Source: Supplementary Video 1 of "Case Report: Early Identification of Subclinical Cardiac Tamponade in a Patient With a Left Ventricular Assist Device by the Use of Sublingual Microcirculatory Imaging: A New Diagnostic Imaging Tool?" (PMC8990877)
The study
The authors use a hand-held video microscope to image the small blood vessels under the tongue of a 39-year-old man with severe heart failure at several times before and after he receives a continuous-flow left ventricular assist device (HeartMate II), and ask whether such imaging is useful for bedside monitoring.

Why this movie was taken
It is the recording from the day before the device was implanted, for comparison with later recordings. It shows living sublingual tissue by Cytocam incident dark-field (IDF) imaging: a ring of light-emitting diodes in the probe tip lights the tissue, with no dye or fluorescent marker. In this kind of imaging red blood cells generally appear dark because haemoglobin absorbs the light, so vessels are seen through the cells they contain. Single greyscale panel, 94 frames, 720 by 572 pixels. The probe is hand-held, so the whole view can shift. Frame interval and scale are not stated. The caption mentions red arrows, but none are seen in the first and last frames. The file was identified by its name and caption; the frames carry no label.

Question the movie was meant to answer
How do red blood cells move through the small sublingual vessels of this patient before implantation, and how densely are the capillaries filled?

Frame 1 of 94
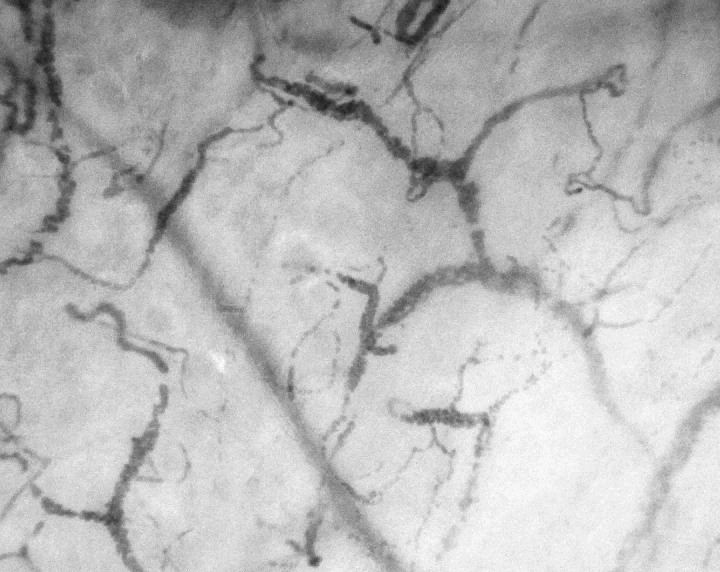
The sublingual mucosa is fed by arterioles that branch into capillaries about as wide as one red cell, where oxygen leaves haemoglobin, and drained by converging venules. Arterial pressure minus venous pressure drives this flow, so a failing left ventricle can starve it from both ends, through low output and venous congestion. The recording tests how well red cells still move through this bed, and how many capillaries they fill, before a pump takes over. Haemoglobin absorption shows only the red cells; walls and plasma are invisible.

In this patient the branching vessels, probably venules, hold packed red cells in coarse, granular columns with ragged edges, and the column below the central junction is broken by a pale gap. Red cells aggregate at low shear elsewhere, so the graininess may reflect slow flow, but it cannot show it: Cytocam light pulses last 2 ms (PMC4512989), and short pulses limit the blurring of fast cells (PMC4748457). The long, straight vessel crossing the field is smooth, probably because it lies deeper and out of focus, though faster flow is possible. Many fine capillaries carry beaded, widely spaced cells, so they are unevenly filled, and wide areas between vessels show few filled capillaries. Some breaks may be plasma gaps, others vessels leaving the focal plane. One frame cannot establish speed or direction; the shifting of these gaps will.

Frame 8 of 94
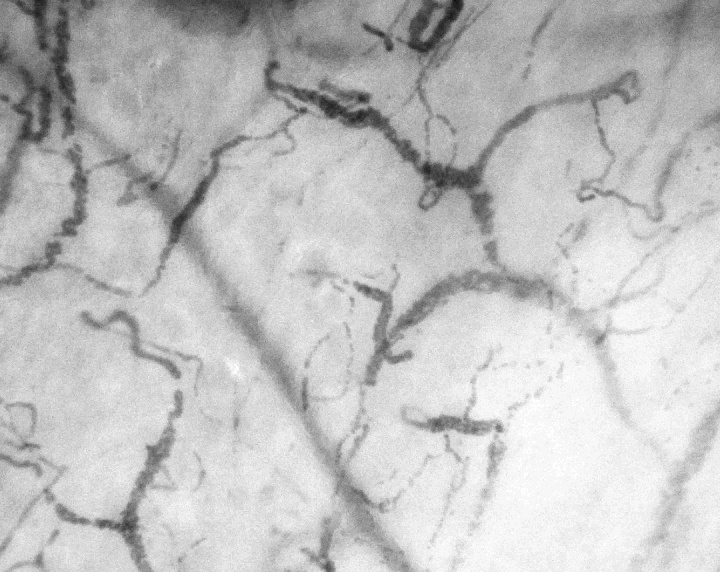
Red cells are moving through most of this bed, slowly in the packed columns and in separated groups in the fine vessels, so oxygen delivery to some capillaries is intermittent. The fine capillary joining two venule-like vessels held a nearly continuous line of cells; a break now sits at its bend, probably plasma passing between cells. In the vessel that meets the arching venule, the packed column's blunt end has drawn closer to their junction, with only a thin, beaded line behind it, as expected if its cells pass on into the arch. The pattern inside the arch has slid the same way, away from that junction, by about half its width.

The ragged venule has also shifted as a unit, by about half its width, away from the end where the joining capillary meets it. Cells in the far arm of the central junction move faster, toward the junction. These directions make several wide vessels collecting channels that still drain. The winding vessel's break near the lower branching venule barely moves, and the gap below the central junction has shifted only slightly toward the arch. Flow is therefore slow in some branches and nearly stalled in others, although the unknown frame interval prevents an absolute speed.

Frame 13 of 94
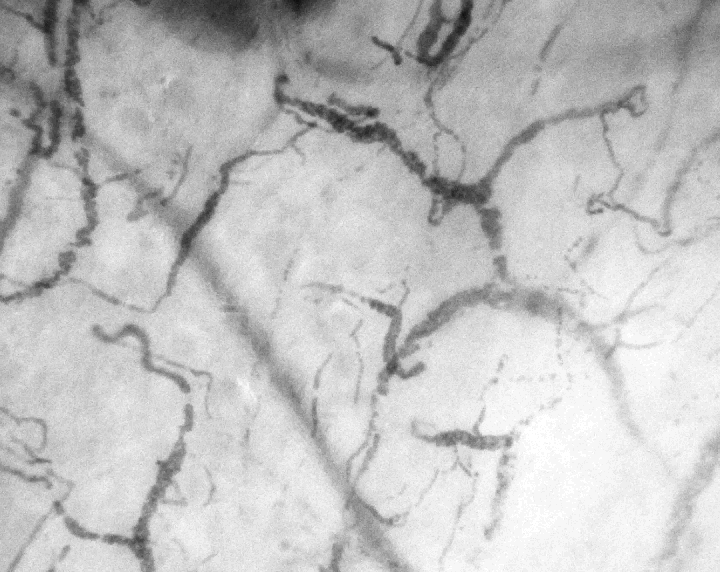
Cells and plasma are passing through the fine vessels in alternation, while the wider columns advance more slowly but steadily. The joining capillary has refilled across its bend, supporting the idea that the earlier break was plasma between cells. In the capillary loop beside the arching venule, the beads on one limb have merged into a thin line while the lower turn has emptied, so its filling changes quickly. The packed column meeting the arch now breaks into smaller clumps along its lower part as more cells leave it for the arch.

The ragged venule on the far side of the long vessel keeps the shapes of its clumps and gaps, but they have slid together by roughly another half of its width, again away from the joining capillary's entry. It is slow rather than stopped. Below the central junction, the detached segment and the pale gap behind it are essentially where they were, so this link shows almost no net passage. The winding vessel's break also keeps its place. Local differences in resistance and driving pressure probably produce this mixture of intermittent, slow and near-stalled flow.

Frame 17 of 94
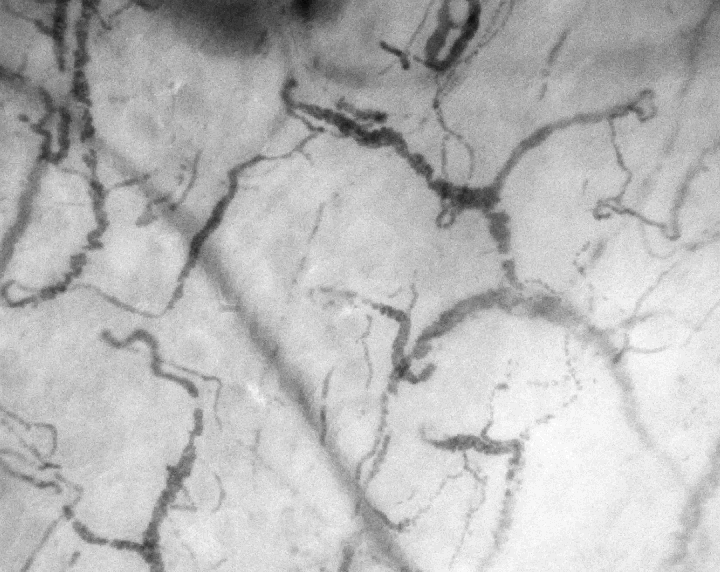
Red cells continue to travel through the fine vessels as short trains separated by plasma, while neighbouring wide columns creep. A fine vessel between the long straight vessel and the arch, which held only faint beads, now carries a longer, nearly continuous file. Under the arch, the transverse row of single cells has thinned, and the small capillary climbing from the short lower venule has regrouped its cells with a gap above. That venule is moving cells too: its pattern slides from its blunt end toward the corner and down the descending limb, its blunt end has become a narrow tail and the limb looks looser.

The ragged venule keeps recognisable clumps and notches, but since the opening frame the whole pattern has travelled more than one column width away from the joining capillary's entry. Preserved clumps in slow, ordered flow can look stationary when only their shapes are compared. The winding vessel's break and the column below the central junction have changed little, so cells there are close to stalled while other paths carry them past. Because red cells carry the oxygen, such uneven passage would make local supply patchy.

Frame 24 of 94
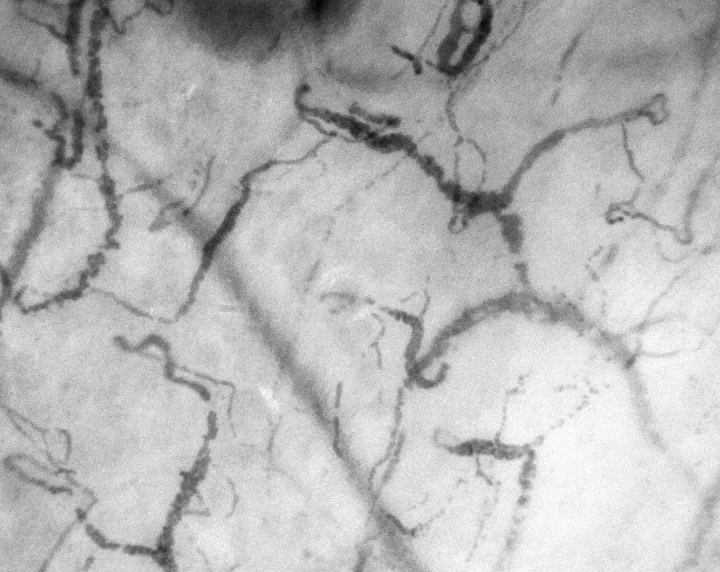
Red-cell passage remains intermittent, with fresh plasma gaps where cells had been closely spaced. Under the arch, the descending file of single cells has largely disappeared while its transverse and oblique rows persist, so part of this capillary path now carries few visible cells. The file had been running from the arch's far side down to the short lower venule, so its tail has passed on without replacement.

The small knotted capillary beyond the junction's far arm also has a gap in the limb joining it to that arm, with separate cells in its coil. The gap entered from the coil side as the previous one moved up toward the arm, which makes this limb the coil's outflow, draining into the far arm. Cells have filled the hooked end of the vessel meeting the arch more evenly, so they appear to go round the hook on their way into the arch.

The ragged venule's upper column has loosened into different clumps, while its whole pattern has slid another half of a column width in the same direction. Below the central junction, the packed column and its gap have scarcely moved and only the lower fragments are thinner. The winding vessel's break is also unchanged, consistent with a stall or a dip out of focus.

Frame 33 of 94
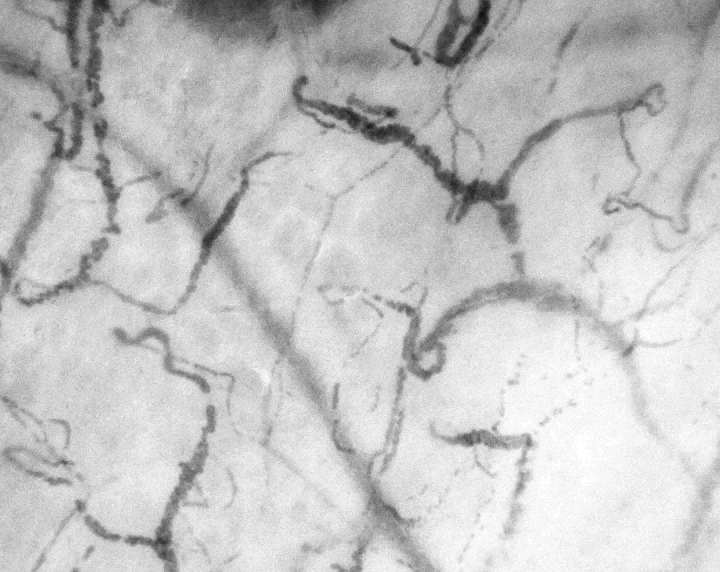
Red cells have reached a capillary that was carrying almost none. The fine vessel running from beneath the upper venule toward the long straight vessel held only scattered cells and a short train; its bend and lower limb filled first in view, then the rest, giving one thin, nearly continuous file that has persisted. The direction remains unclear. Neighbouring vessels stay sharp, so refocusing is an unlikely cause.

Late in the interval, the nearby joining capillary lost the cells in its half toward the upper venule. Cells are probably being divided unevenly at upstream branches, or small pressure and tone changes are shifting flow; the frames cannot separate these. This qualifies my first note: an apparently bare area can contain an open, plasma-filled capillary, so one frame underestimates capillary density.

The ragged venule has opened a gap near its bend, supporting slow, uneven movement. The clump below the central junction and the winding vessel's break have scarcely changed, so flow toward the arch remains unproven.

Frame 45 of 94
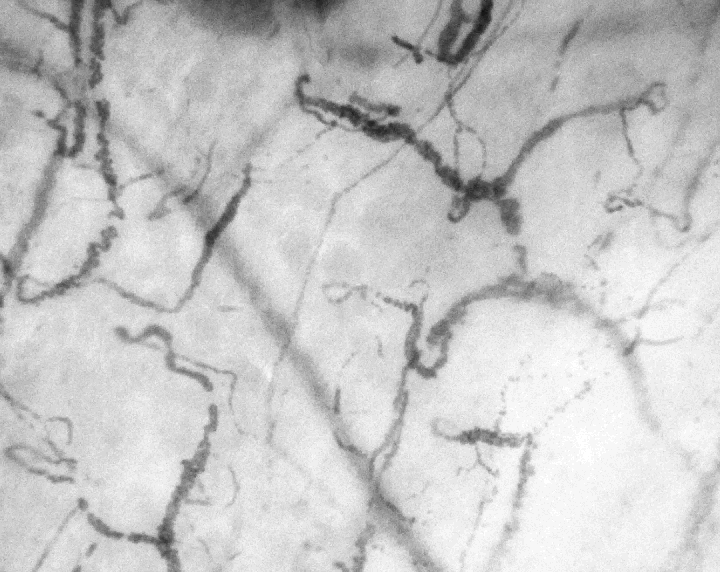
The joining capillary gives a clear sign of flow direction: its red-cell train is moving away from the upper venule, across the long straight vessel and toward the ragged venule. The train's trailing end withdraws steadily around the upper bend until cells remain only in the straight limb. Plasma occupies the segment they leave, but not plasma alone: isolated cells step one by one from the bend of the refilled fine capillary, through a faint loop, into that segment. By the end a beaded file is also appearing from a fine vessel beside the upper venule. The capillary therefore seems to have two inlets, both carrying few cells. Its lower limb stays filled, so the train advances slowly.

The arch has changed from a fairly smooth band to coarse clumps, especially near its hooked end. Its pattern keeps sliding away from the hook at an unchanged pace, so the clumps have probably been carried in from upstream rather than formed by slowing; a small focus shift could contribute. The ragged venule has moved on by nearly one column width. The previously refilled fine capillary remains occupied, while the winding vessel's break persists, so perfusion is still uneven.

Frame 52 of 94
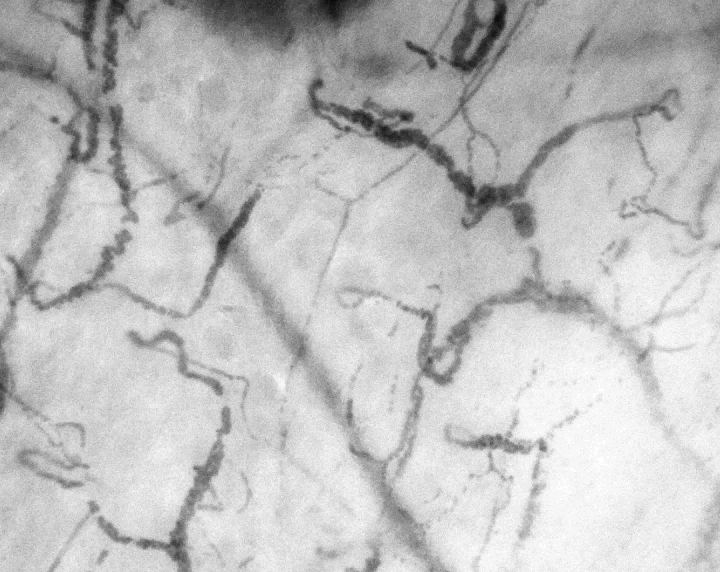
Cells are gradually entering fine side paths, while the ragged venule has come almost to a halt after creeping steadily. The joining capillary supports the direction proposed earlier: the rear of its packed train has receded further down the straight limb, and single cells, widely spaced, now string along the gap behind it. Plasma separates the two groups, so flow here continues, but slowly and in pulses of haematocrit.

The fine capillary that refilled earlier now shows a second branch meeting its bend, and a neighbouring capillary near the arch carries a dotted file where almost none was seen. Probably cells have entered open, plasma-filled vessels, although these appear mostly in the last frames as the probe shifts, so a small focus change may help reveal them. The limb between the knotted coil and the far arm has become more continuous.

Below the central junction, the rounded clump and the gap under it have edged back toward the junction, and a thin file reaching up from the arch has lengthened behind them. This link may therefore be backing up slightly rather than draining into the arch, while the arch itself keeps moving. The winding vessel's break is essentially unchanged.

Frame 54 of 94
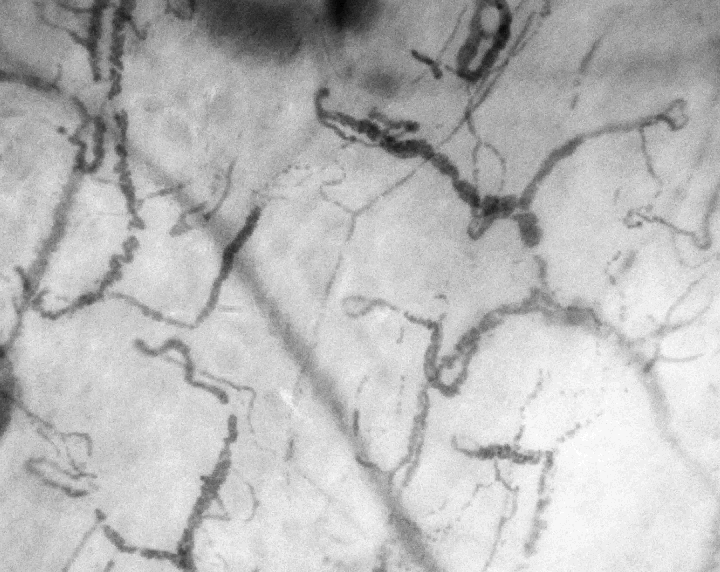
Red cells keep redistributing through the finest capillaries, so even over this short interval capillary filling changes faster than most venular flow. The limb joining the knotted coil to the far arm shows this best: its upper part still holds a smooth file, but the half nearer the coil has lost its cells since the previous frame, leaving a plasma gap. Since this limb has been carrying cells from coil to arm, the gap marks plasma leaving the coil behind the last group.

The side branch of the refilled fine capillary now traces on through a small loop to the dotted files near the upper venule, supporting its role as an inlet to the joining capillary. Under the arch, a transverse row of widely spaced cells is visible again, indicating a low-haematocrit capillary, although slight refocusing may help reveal both. The rear of the joining capillary's packed train has receded slightly, consistent with the proposed direction.

The wide vessels differ among themselves: the arch and the far arm continue to carry cells, the ragged venule is only just starting to move again, and the clump below the central junction and the winding vessel's break have hardly moved. Uneven cell distribution at branches probably coexists with persistent slow outflow.

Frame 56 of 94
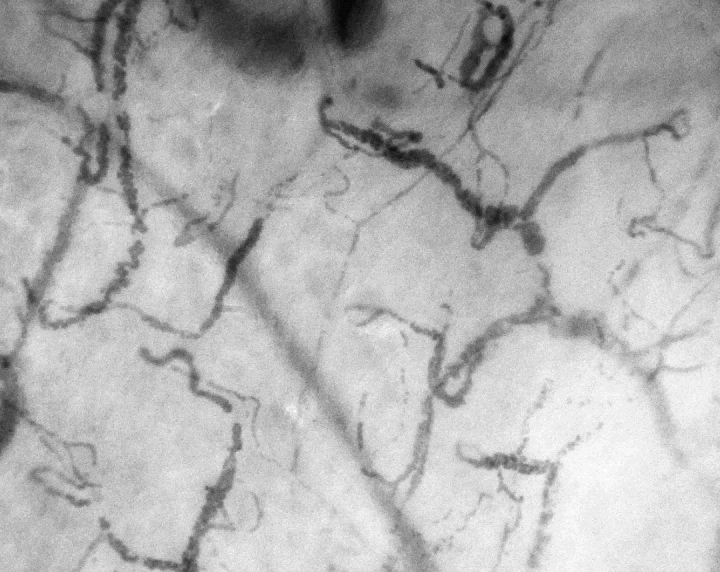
The ragged venule is moving again, and faster than before its pause: its clumps and the gap at its bend have slid about half a column width in two frames, away from the joining capillary's entry. The arch is moving too. Several collecting vessels are therefore not fixed columns but channels whose flow changes within a few frames. The probe is also shifting across the mucosa, and probe pressure can hold up thin-walled venules (PMC4748457), so released pressure is as plausible a cause as a change in the patient's own flow.

Small capillary turns are meanwhile losing cells. In the loop beside the arch, cells that traced the whole turn have left its lower limb, leaving a file in the upper limb only. The knotted coil has thinned, and the plasma gap between it and the far arm remains while cells beyond the gap move on toward the arm, though slight refocusing could contribute.

A pale gap has opened in the arch where the thin file from the central junction joins it. Plasma carried between clumps along the arch would explain this, although its far side is softening in focus. The clump below the junction and the winding vessel's break are little changed, and the joining capillary's train has not clearly advanced.

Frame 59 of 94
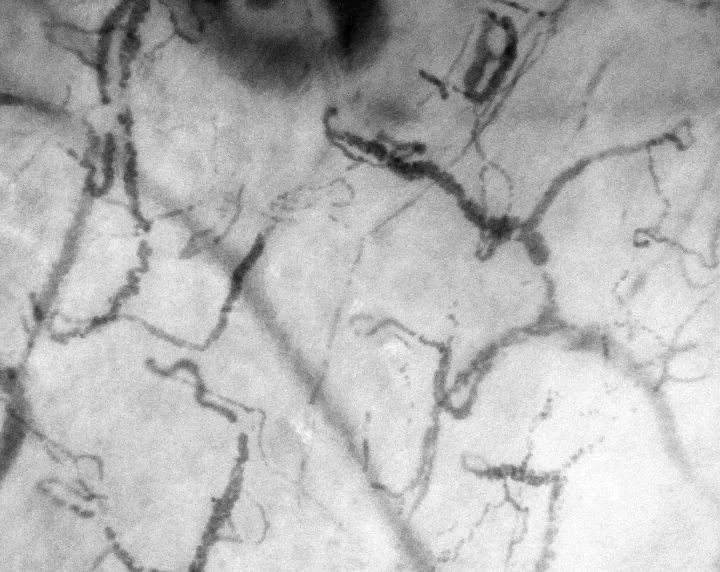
The collecting vessels have sped up: the ragged venule's pattern has slid about one column width away from the joining capillary's entry in three frames, and the arch's about half a width away from its hook. Both paces are well above those of the opening frames. Easier outflow, changed driving pressure or less probe pressure could each do this.

A new group of red cells has left the knotted coil. The plasma gap has moved up the limb toward the far arm, cells have reappeared between it and the coil, and the coil's turns are darker again. The order of these changes supports flow from the coil into the far arm.

The thin link between the central clump and the arch has thickened, and the pale gap at its lower end has closed. The gap under the clump has crept closer to the junction, so these cells have probably been pushed up from the arch end rather than released by the clump; a small focus change could contribute. The refilled fine capillary is losing cells at its bend, leaving separated files above and below, so its better filling was temporary. The joining capillary's packed train has changed little, and the winding vessel's break persists.

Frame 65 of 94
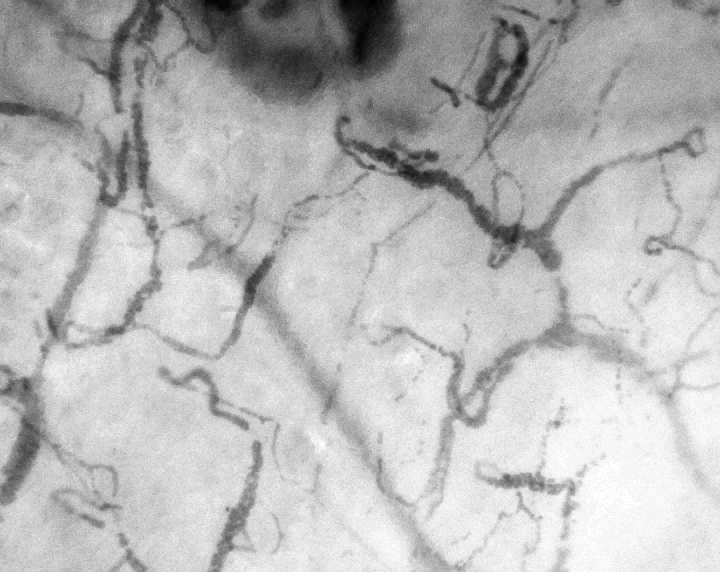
Red cells have bridged most of the plasma gap in the joining capillary, giving strong evidence for its flow direction. Cells first reappeared as short dashes beside the upper venule, then extended away from it into a fine, nearly continuous file approaching the packed train. The rear of that train has receded further down the straight limb. This group enters by the direct inlet, a fine vessel running along the upper venule's edge, while other cells still cross the small loop; the upper venule itself hardly moves and need not feed the capillary.

The ragged venule's upper column has become thinner and more loosely beaded because it is now flowing briskly: its pattern has travelled well over a column width, and its bend gap has passed up the vessel. The refilled fine capillary has regained cells at its bend, while the hooked end of the vessel meeting the arch has thinned, although slight refocusing may contribute. In the limb above the knotted coil, a plasma gap has moved close to the far arm.

Below the central junction, the gap has withdrawn further toward the junction, with the file behind it lengthening from the arch. This slow retreat suggests reversed flow in the link while the larger paths drain. The winding vessel's break persists and has lengthened a little.

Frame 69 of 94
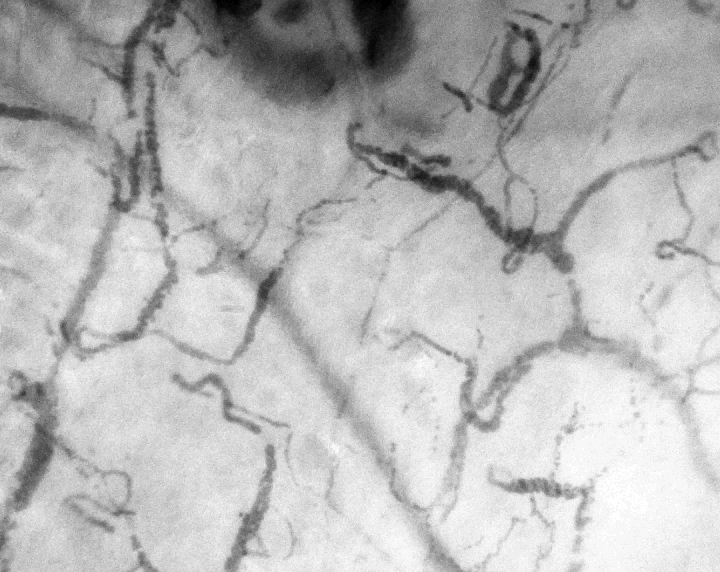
The joining capillary has passed on most of a train of red cells, and a new plasma gap is now following it. At first its fine file reached back to the small inlet beside the upper venule. The file then darkened, its front closed up against the packed train near the long straight vessel, and late in the interval its rear broke away from the inlet, leaving only short dashes there. Rear and front moving the same way again supports flow toward the ragged venule, with cells entering in bursts.

The capillary loop crossing the upper venule now has a more continuous file in its stem; cells run up both sides of the loop and join there, so the stem drains it, away from the venule. The refilled fine capillary has broken again at its bend, its cells grouped in a shorter lower segment.

The short lower venule and the ragged venule show coarser cross-banding and serrated edges. Stacked or clumped cells could look like this, but the ragged venule is moving about a column width in these four frames, so low shear is not the obvious reason, and probe motion may sharpen the pattern. The gap below the central junction has shifted slightly toward the junction again; the winding vessel's break remains.

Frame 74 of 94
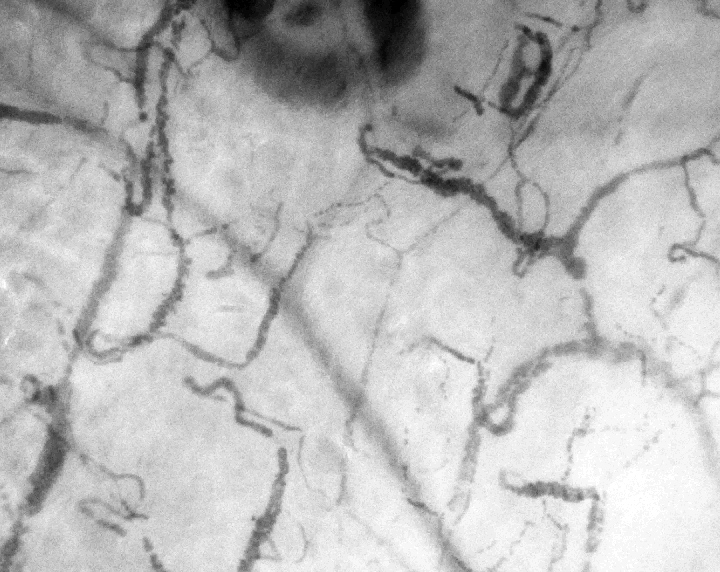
Red cells are again entering the capillaries in bursts, and the joining capillary's dense train is spreading out rather than moving as a block. Its dark, swollen part over the long straight vessel has thinned into a narrower, granular column, while the file behind it has thickened. The next cells come by the other inlet: a line from the bend of the refilled fine capillary now traces the small loop, with separate cells beyond it at the joining capillary's upper bend. The refilled capillary is continuous at its bend again, and its file now reaches down to the long vessel; slight refocusing may help reveal the lowest part.

The vessel meeting the arch has quickened: its upper limb has moved about a column width toward the hook, whose outer part has largely lost its cells, and the arch carries its pattern on at a similar pace. In the limb above the knotted coil, a thicker train is on its way to the far arm. The short lower venule's descending limb looks more densely filled, in keeping with transfer around its corner.

Below the central junction, the gap has stopped withdrawing and begun to move back toward the arch, so this link reverses. The winding vessel's break persists, and is now distinctly longer than at the start.

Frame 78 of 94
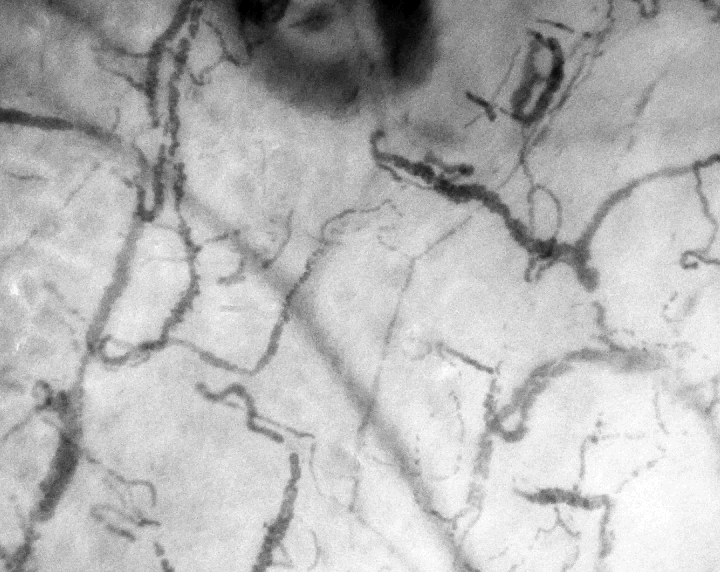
The link between the central junction and the arch is now moving toward the arch. The clump and the pale gap below it have shifted that way together, while the broad file ahead of the gap has thinned progressively to separate fragments as its cells pass into the arch. This continues the recent reversal, after a spell in which the same gap withdrew toward the junction. The arch's far side has faded too, so focus may exaggerate the thinning.

In the joining capillary, the dashes at the bend near the upper venule have merged into a continuous fine file, supplied through the small loop from the refilled fine capillary, while the straight limb behind the long vessel's crossing has narrowed and become more granular. A new group therefore follows the loosening train, as in earlier bursts. In the limb between the knotted coil and the far arm, the thick train has spread into a longer, thinner file; its cells change too quickly here to follow individually.

A beaded capillary loop beneath the vessel meeting the arch is now visible, through refilling or slight refocusing. The ragged venule and the arch continue to drain, whereas the winding vessel's break persists, so perfusion stays uneven.

